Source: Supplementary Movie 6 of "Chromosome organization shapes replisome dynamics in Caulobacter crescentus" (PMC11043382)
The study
The authors film replisomes, the protein machines that copy DNA, in live Caulobacter crescentus. This bacterium copies its single circular chromosome once per cell cycle, with one replisome for each chromosome arm. They ask how the two sister replisomes are arranged and move during replication.

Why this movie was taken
Most of their films use 2 min intervals; this one uses 10 s intervals to follow replisome movement more finely in wild-type (CB15N) cells. The text cites it when discussing cells late in replication. DnaN, the replisome's β-clamp (sliding clamp), is fused to sfGFP and expressed from its native locus. Four panels side by side appear to show four separate cells: phase contrast in grey (cell bodies dark), with DnaN-sfGFP overlaid in a purple-orange-yellow scale, brighter meaning more signal. There is no separate marker for the DNA, the terminus or the division site. 40 frames, printed clock 00:00 to 06:30 min:sec. Scale bar 2 µm.

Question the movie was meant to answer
How do DnaN spots move over several minutes, relative to each other and to their position in the cell?

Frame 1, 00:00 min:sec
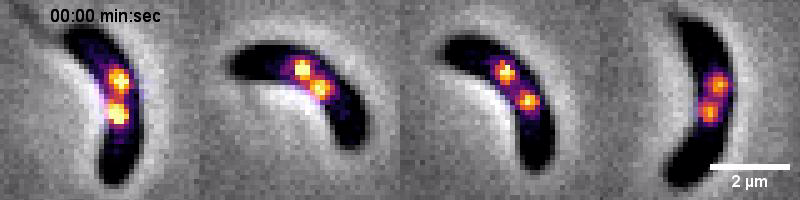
Each of these four Caulobacter cells is copying its one circular chromosome with two replisomes that start at the same origin and work around opposite arms toward the terminus. The β-clamp DnaN is a ring that encircles DNA and holds the polymerase on its template. Because clamps stay on newly made DNA for a while, especially on the lagging strand where each Okazaki fragment needs its own, a DnaN focus marks active synthesis plus a short wake of clamps behind the fork. In earlier Caulobacter work, replication began near the stalked pole and the replisomes drifted toward midcell as copied DNA was segregated to both poles.

In all four cells the clamp is concentrated in two resolved foci about 0.6–0.9 µm apart along the long axis, in the middle part of the cell, with only weak signal elsewhere. The simplest reading is that the sister replisomes are both engaged and spatially separate rather than held in one factory. The central position and long cell bodies fit a mid-to-late stage of replication, though no terminus marker confirms this. Ten-second sampling can now test whether the pair stays apart, or whether the replisomes repeatedly meet and separate as the DNA they are bound to moves.

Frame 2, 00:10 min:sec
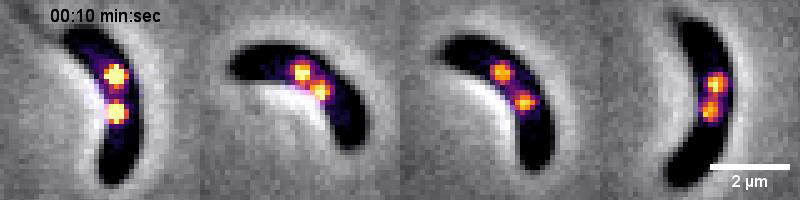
The sister replisomes stay apart over these 10 s: all four cells keep two DnaN foci near the middle of the cell, and no pair merges or splits. The shifts are only about one camera pixel (roughly 0.1 µm), too small to call directed movement from two frames. In the leftmost cell, the replisome nearer the upper pole ends slightly farther from its partner, and the DnaN signal between them falls as both foci look more compact. This could be local motion of the chromosome around each fork, but a small focus change could also sharpen the spots, so it does not show clamps unloading.

Copying itself should add little here. At a few hundred base pairs per second, as expected from Caulobacter's genome size and S-phase length, each fork would copy only several kilobases in 10 s. Jitter on this timescale therefore probably reflects fluctuation of the DNA carrying the replisome rather than its progress toward the terminus.

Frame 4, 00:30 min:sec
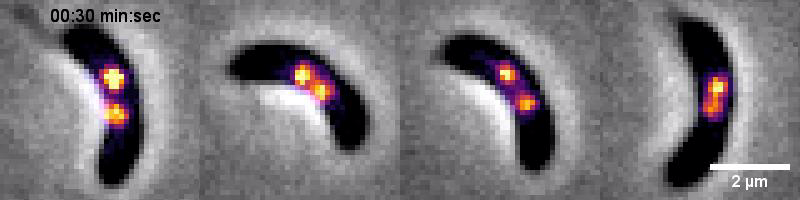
The sister replisomes can change their spacing within seconds, and in the rightmost cell they do so in both directions. Its two DnaN foci first move apart, from about 0.65 to 0.8 µm, then close to roughly 0.5 µm by 00:30, where clamp signal bridges them. They are nearly touching but still two peaks, so this is an approach, not a merger. A reversal this fast cannot come from fork progress, which covers only a few kilobases in 10 s. It more likely reflects fluctuation of the DNA carrying each replisome, although tilt of the pair out of the focal plane could exaggerate the shortening.

The other three pairs hold their spacing, near 0.9 µm in two cells and 0.6 µm in the second, which suggests that each pair's mobility differs. Focus brightness also varies: in the third cell the dimmer partner at 00:20 recovers 10 s later. That reversal is better explained by focus or noise than by clamps unloading and reloading.

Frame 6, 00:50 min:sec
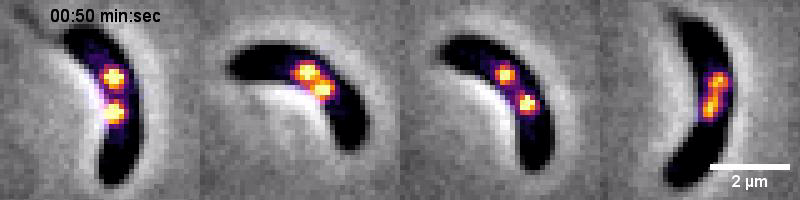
The rightmost cell's sister replisomes separate again after their approach, so that approach was brief and did not lock them into one factory. The two DnaN foci go from about 0.55 to 0.65 µm apart by 00:40 and stay near that spacing at 00:50. Clamp signal still links them, perhaps from overlapping blur or clamps left on DNA between the forks. The second pair holds near 0.6 µm. The two wider pairs stay near 0.85–0.9 µm apart, apart from a one-pixel dip in the leftmost cell, where the replisome nearer the stalked pole moves in and back. This fits loosely coupled replisomes, each carried by its own fluctuating stretch of chromosome.

At 00:40 the total clamp signal dips in three of the four cells and recovers by 00:50, so a small shared change of focus probably explains much of it. In the rightmost cell one replisome dims far more than its partner, which suggests that it also moved in depth by itself. Clamp turnover is a less likely cause: in E. coli a clamp stays on DNA for about three minutes (PMC4284645).

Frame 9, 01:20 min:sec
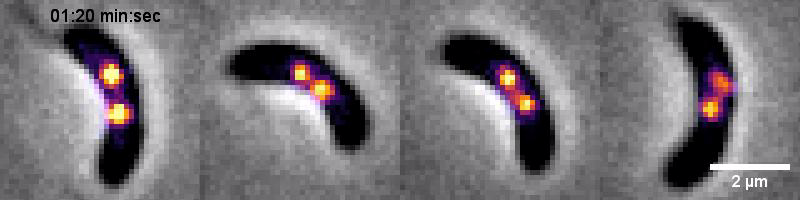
Sister replisomes keep drifting independently, and now even a widely spaced pair moves. In the third cell, the two DnaN foci draw together step by step over 30 s, from about 0.9 to 0.75 µm, and clamp signal fills in between them. In the leftmost cell the pair instead widens from about 0.85 to 1.0 µm, and in the second from about 0.55 to 0.65 µm. The rightmost pair closes to under 0.6 µm at 01:00, then reopens to 0.7 µm. My earlier suggestion that pairs differ in mobility is therefore weakened: the wide pairs may simply fluctuate more slowly. Still, these net shifts are only one or two pixels.

All pairs remain resolved and near the middle of the cell, as expected if a flexible chromosome tethers each fork. In the third cell the brighter partner switches. In the rightmost cell one focus dims and spreads toward the outer curve, probably as its replisome moves in depth rather than through lasting clamp loss.

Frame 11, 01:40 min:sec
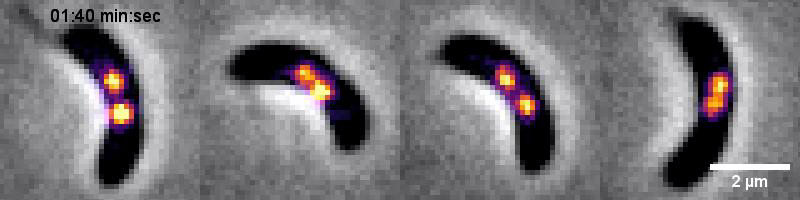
In the rightmost cell the sister replisomes close in a second time, from about 0.7 to just over 0.5 µm. By 01:40 their DnaN foci form one elongated patch with two barely distinct maxima. This is about as tight as their first approach at 00:30, and the patch is still too long to call a merger. The replisome that had dimmed and spread regains a bright, compact focus within 10 s, which supports motion in depth over lasting clamp loss.

In the leftmost cell the gap shrinks from about 1.0 to 0.8 µm, mostly because the replisome nearer the stalked pole moves while its partner stays put. The second cell shows a smaller, similarly one-sided approach. Each fork therefore seems to follow its own stretch of chromosome, since a shared carrier would move both. The third pair stops closing and reopens slightly, to about 0.8 µm, as the clamp signal between the foci fades. That weakens any idea that its earlier approach was sustained convergence; fluctuation around a preferred spacing fits better.

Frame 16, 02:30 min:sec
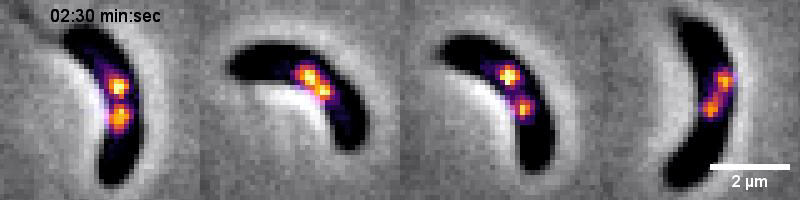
The rightmost cell's sister replisomes come apart again within 10 s, from the near-overlap at 01:40 to about 0.7 µm. They then stay about 0.65–0.75 µm apart through 02:30, so this approach was transient too. The pair now lies obliquely, with one replisome toward the outer curve, suggesting the forks also shift across the cell width. A dim bridge of clamp signal persists between them.

The leftmost pair instead narrows from about 0.9 to 0.75 µm, mostly between 02:00 and 02:20, as the replisome nearer the stalk-bearing pole moves toward its partner. From 02:10 weak DnaN signal lies about 0.4 µm poleward of that focus, possibly clamps left on newly copied DNA, though blur could contribute. The second pair tightens to about 0.5 µm and its brighter partner switches, while the third widens from about 0.75 to nearly 0.9 µm.

The pairs change spacing in opposite directions while the cells stay still, which fits forks carried by locally fluctuating DNA. By 02:30 the clamp signal has fallen by roughly a tenth in all four cells at once. A shared drop points to focus, not to clamp unloading.

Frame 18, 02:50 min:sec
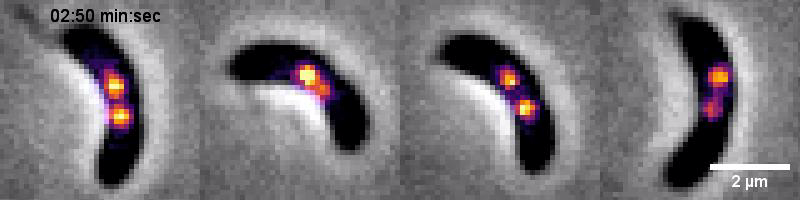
The leftmost cell's replisomes make their closest approach so far and separate again within 20 s, so their earlier narrowing was another fluctuation and not convergence. Their DnaN foci go from about 0.75 to 0.6 µm apart at 02:40, then reopen to nearly 0.8 µm. Almost all of this comes from the replisome nearer the stalked pole moving in and back while its partner stays put, which again suggests that each fork follows its own stretch of chromosome. Faint clamp signal stays in place on the poleward side of that replisome.

In the rightmost cell, too, mainly one replisome moves, leaving the outer curve and widening the pair to just over 0.8 µm, now more along the cell axis. Its nearly stationary partner dims across both intervals. Clamp signal is low in all four cells over this period, so a shared shift of focus contributes. This replisome dims more than its sister, however, so it probably also moved in depth, and clamp loss cannot be excluded unless the signal returns.

The second pair opens briefly to about 0.6 µm and closes again, with one focus dimming; the third stays near 0.85–0.95 µm while its brighter partner switches.

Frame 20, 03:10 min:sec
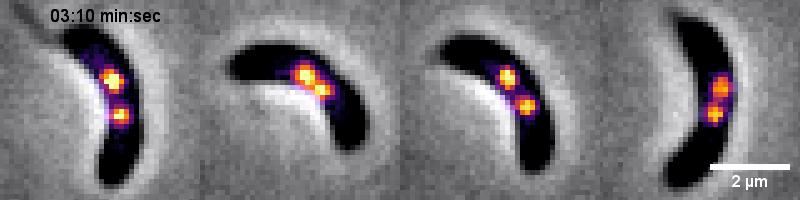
The rightmost cell's dimmed replisome regains its DnaN signal, settling the question left open at 02:50. Its focus brightens by 03:00 and matches or exceeds its partner by 03:10, so there was no lasting clamp loss. Clamp signal recovers in three of the four cells by 03:10, so a return to focus explains this more simply than rapid reloading. This pair also draws in from about 0.8 to 0.65 µm, mostly in the last 10 s, as the replisome near the outer curve moves toward its partner. The partner shifts only about a pixel in the same direction.

In the leftmost cell, clamps poleward of the replisome nearer the stalked pole show as a distinct lobe at 03:00, about 0.4 µm from the focus, and weaken by 03:10. Signal has sat in nearly the same place since 02:10 while the replisome moved in and out beside it. Fork motion during one exposure would not do that, so the lobe is probably a separate cluster of clamps left on copied DNA behind the fork. The pair reopens to nearly 0.9 µm.

The second pair stays tight (0.5–0.55 µm), with its dim focus recovering, and the third holds near 0.85 µm. Both fit continued fluctuation around a cell-specific spacing.

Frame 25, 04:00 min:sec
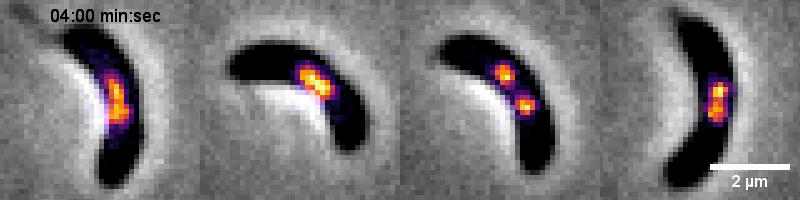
The leftmost cell's sister replisomes make their tightest approach so far. Their DnaN foci close from nearly 0.9 to about 0.75 µm by 03:30, hold near there, then come to roughly 0.5–0.6 µm in the last 10 s. By 04:00 they form one elongated patch with only weak maxima. The replisome nearer the stalked pole contributes most, moving in by about 0.2 µm while its partner barely shifts. The patch is too long for true co-localisation.

The poleward lobe beside that replisome has been present for most of this interval and is clearest at 03:40 and 03:50. At 04:00 the lobe and the two replisomes lie close enough in a row to blur together, which probably accounts for the patch's length. Persistence for nearly two minutes favours a real cluster of clamps, probably left on newly copied DNA. It is compatible with the roughly three minutes that a clamp stays on DNA in E. coli (PMC4284645).

The rightmost pair also closes, from about 0.65 to just over 0.5 µm, and the second pair becomes barely resolved, while the third widens slightly to about 0.9 µm. Whether the leftmost approach lasts will show if it is more than fluctuation.

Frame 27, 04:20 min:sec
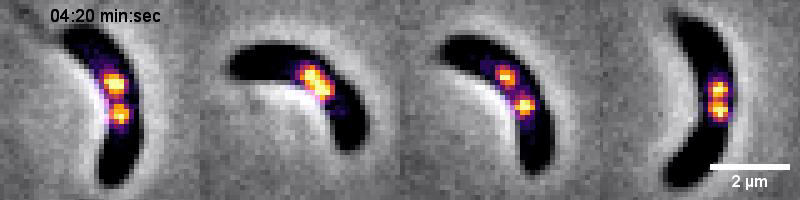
The leftmost cell's sister replisomes part again, so their tightest approach was also transient. Their DnaN signal remains one elongated patch through 04:10, then resolves within 10 s into two compact foci nearly 0.8 µm apart. The replisome nearer the stalked pole springs back by about 0.2 µm, while its partner stays within about a pixel. The patch's outer ends barely move; what changes most is the clamp signal between the replisomes, which clears. This fits a replisome that swung toward its partner and back while the clamp lobe behind it marked the poleward end. Defocus may have added to the smearing, and the lobe is now faint.

The rightmost pair opens from just over 0.5 to nearly 0.7 µm and closes again. Clamp signal is low in all four cells at 04:00–04:10 and recovers in all of them by 04:20, which points to a shared shift of focus and not clamp loss. The second pair remains tight, with one replisome dimming more than its partner, probably by moving in depth. The third holds at 0.85–0.9 µm. Close spacing still does not lock any pair into a lasting single focus.

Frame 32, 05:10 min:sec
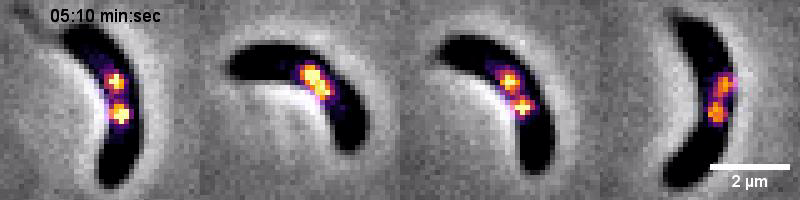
The third cell's sister replisomes now draw together about as closely as they have in the movie. Their DnaN foci are about 0.9 µm apart at 04:30, then close stepwise to roughly 0.7 µm by 05:10. Nearly all of this comes from one replisome moving in while its partner stays within about a pixel, again suggesting that each fork follows its own stretch of chromosome. The mobile replisome's focus is dim and diffuse at 04:30 and 04:40, then compact and bright at 04:50, so it probably moved in depth and kept its clamps.

The rightmost pair springs from about 0.5 to 0.7 µm within 10 s and stays near that spacing, turning oblique by 05:10. Its foci drop from their unusually bright 04:20 level to the level they have had for most of the movie, so this is no sign of clamp loss.

After its close approach, the leftmost pair holds at 0.8 µm, while the second stays barely resolved near 0.5 µm. The poleward lobe beside the leftmost replisome is no longer distinct from 04:30 on, although this cell is not dimmer then. Its clamps may have unloaded or the DNA carrying them may have moved; the marker cannot tell which.

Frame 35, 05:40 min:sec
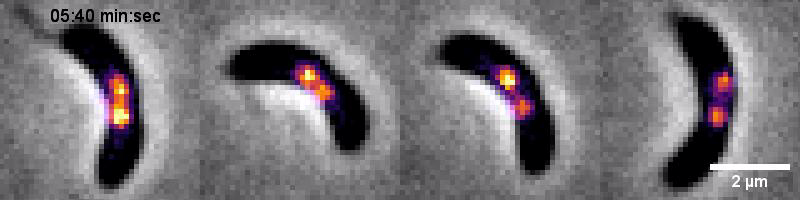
The leftmost cell's sister replisomes close in again, from about 0.8 to 0.65 µm by 05:30, and stay near that spacing. The replisome nearer the stalked pole does most of the moving, shifting in by about 0.2 µm. As at 04:00, the outer end of the signal barely shifts while clamp signal builds up between the forks. The replisome itself has probably moved into the gap and left some clamps trailing at the outer end, though blur could add to this.

The rightmost pair closes to about 0.65 µm, then opens to just over 0.8 µm by 05:40, among its widest spacings. In that last step both replisomes move in opposite directions, so one-sided motion is not a rule; two independently fluctuating tethers allow either. Clamp signal falls in all four cells by 05:40, though least in the leftmost. A shared loss of focus is therefore the likeliest cause of the rightmost pair's dimming, with some bleaching possible.

The third pair reopens from about 0.7 to nearly 0.8 µm, showing that its closing was also transient, while one partner dims. The second loosens slightly to about 0.55 µm.

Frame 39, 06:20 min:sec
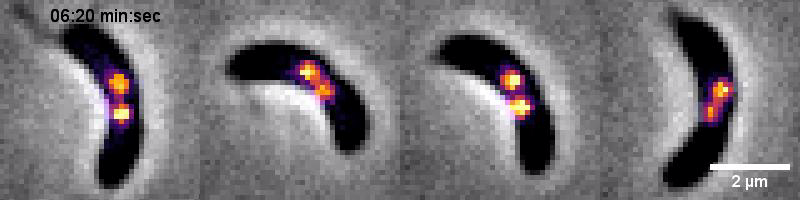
The second cell's sister replisomes make their closest approach so far, then part again. Their DnaN foci close from about 0.55 to just over 0.4 µm by 06:00 and stay one elongated patch without clearly separate peaks at 06:10. Ten seconds later two foci are resolved again, about 0.6 µm apart. Nearly all of this is one replisome swinging in and back while its partner stays put. Even this tight pair does not settle into a shared factory, though blur hides whether the machines briefly touched.

The rightmost pair closes from just over 0.8 to 0.55 µm by 06:00, turning oblique, then stays near 0.6 µm. Its clamp signal dims at 06:10 and recovers by 06:20, mostly in one replisome, while two other cells brighten as well. Focus fits this better than lasting clamp loss. Beneath these swings all four cells have lost roughly a fifth of their signal since the start, which suggests mild bleaching.

In the leftmost cell, clamp signal clears from the gap at 05:50 with little change in spacing, as expected if the replisome eased back or the image sharpened. This pair narrows to 0.6 µm, then reopens to about 0.75 µm. The third pair drifts from 0.8 to 0.7 µm as its dim partner recovers.

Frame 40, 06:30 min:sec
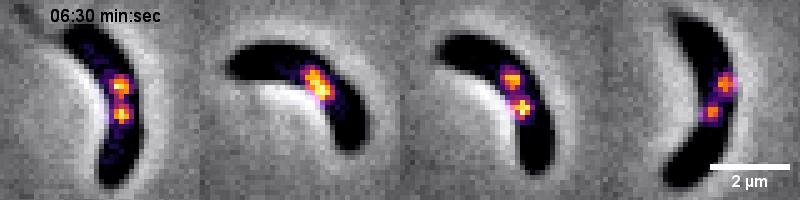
The second cell's sister replisomes close in again just 10 s after parting. Their DnaN foci go from about 0.6 to 0.45 µm apart and fuse into one bright, elongated patch, so this pair has swung in, out and in within three frames. Only one replisome moves, by about 0.15 µm, while its partner stays put. Blur still hides whether the two machines touch, and the movie ends before this approach can reverse.

The rightmost pair does the opposite, opening from about 0.6 to nearly 0.8 µm. The replisome nearer the outer curve shifts one to two pixels away while its partner barely moves, and the clamp signal between them falls sharply, which favours overlapping blur over clamps lodged on intervening DNA. The other two pairs stay at 0.7–0.75 µm.

Over 6.5 min, every pair remains near midcell and fluctuates with no lasting merger. Two pairs nevertheless end tighter than they began: over the first two minutes the leftmost averages about 0.9 µm and the second about 0.6 µm, against roughly 0.7 and 0.5 µm over the last two. In every cell the same replisome does most of the moving along the axis; in the leftmost it is the one nearer the stalked pole. This fits two replisomes carried separately by the flexible chromosome, probably loosely constrained by their shared DNA, although a clamp marker alone cannot show the tether.

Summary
Two replisomes copy the single Caulobacter chromosome, one per arm, and sliding clamps concentrated at each fork appear as a DnaN focus. All four cells start with two such foci near midcell (00:00), fitting mid-to-late replication, although no terminus marker confirms the stage. For 6.5 min each pair fluctuates within roughly 0.4–1.0 µm. The rightmost pair nearly overlaps at 00:30, 01:40 and 04:00 and separates within 10 s each time. The leftmost forms one patch at 04:00–04:10 and resolves by 04:20. The third closes to about 0.7 µm at 05:10 and then reopens. The second is often barely resolved after 02:20, comes closest at 06:00–06:10, parts at 06:20 and closes again at 06:30. Clamp signal dips and recovers in most or all cells together (02:30–03:10, 04:00–04:20), pointing to shared focus changes more than clamp loss, on top of slow dimming by about a fifth. These rapid reversals cannot come from fork progress alone, so the DNA carrying each replisome is probably fluctuating, with the shared chromosome loosely limiting separation.

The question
Partly answered. Sister replisomes stay close but usually resolved, moving apart and together within seconds without a lasting merger (01:40–02:30, 04:00–04:20, 06:10–06:30). They remain near midcell and do not travel toward a pole; pair midpoints shift only about 0.1–0.2 µm. Two pairs also tighten slowly: the leftmost from about 0.9 to 0.7 µm and the second from about 0.6 to 0.5 µm, mostly in the first half. Neither lastingly regains its starting spacing. The third and rightmost show no clear trend, so convergence is not general. Four cells, diffraction blur, single-plane views and no terminus marker prevent conclusions about contact, replication stage or what sets the spacing. These cells may also have been chosen for resolved pairs: in a few cells of the study's 2-min wild-type film, an unresolved single focus is common. In E. coli and B. subtilis sister forks are resolvable only about 20% of the time (PMC5293282).

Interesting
In every cell the same replisome makes the larger movements along the axis, with steps about twice those of its partner (leftmost, 02:30–02:50; third, 04:30–05:10). In the leftmost it is the one nearer the stalked pole. Each fork may be held by its own stretch of chromosome, with the two stretches differing in freedom. Fairly sure of the motion, less of the cause; rapid three-dimensional tracking with labelled loci on both arms, compared with polymer simulations, would test it.

The second pair stays tighter (about 0.4–0.65 µm) than the leftmost and third, which mostly stay at 0.7–0.9 µm. Spacing may reflect the amount of DNA left to copy, or simply tilt. Low confidence with four cells; synchronised cells with a terminus marker, imaged in depth, could separate these.

Clamp signal forms a poleward lobe beside one leftmost replisome for about two minutes (02:10–04:20), staying nearly in place for most of that time while the replisome moves beside it. It is probably clamps left on copied DNA, since clamps in E. coli stay on DNA for about three minutes (PMC4284645). Moderate confidence that it is a separate cluster, low on its nature; two-colour imaging with a polymerase subunit would show whether the lobe lacks polymerase, and single-molecule tracking would measure clamp residence.

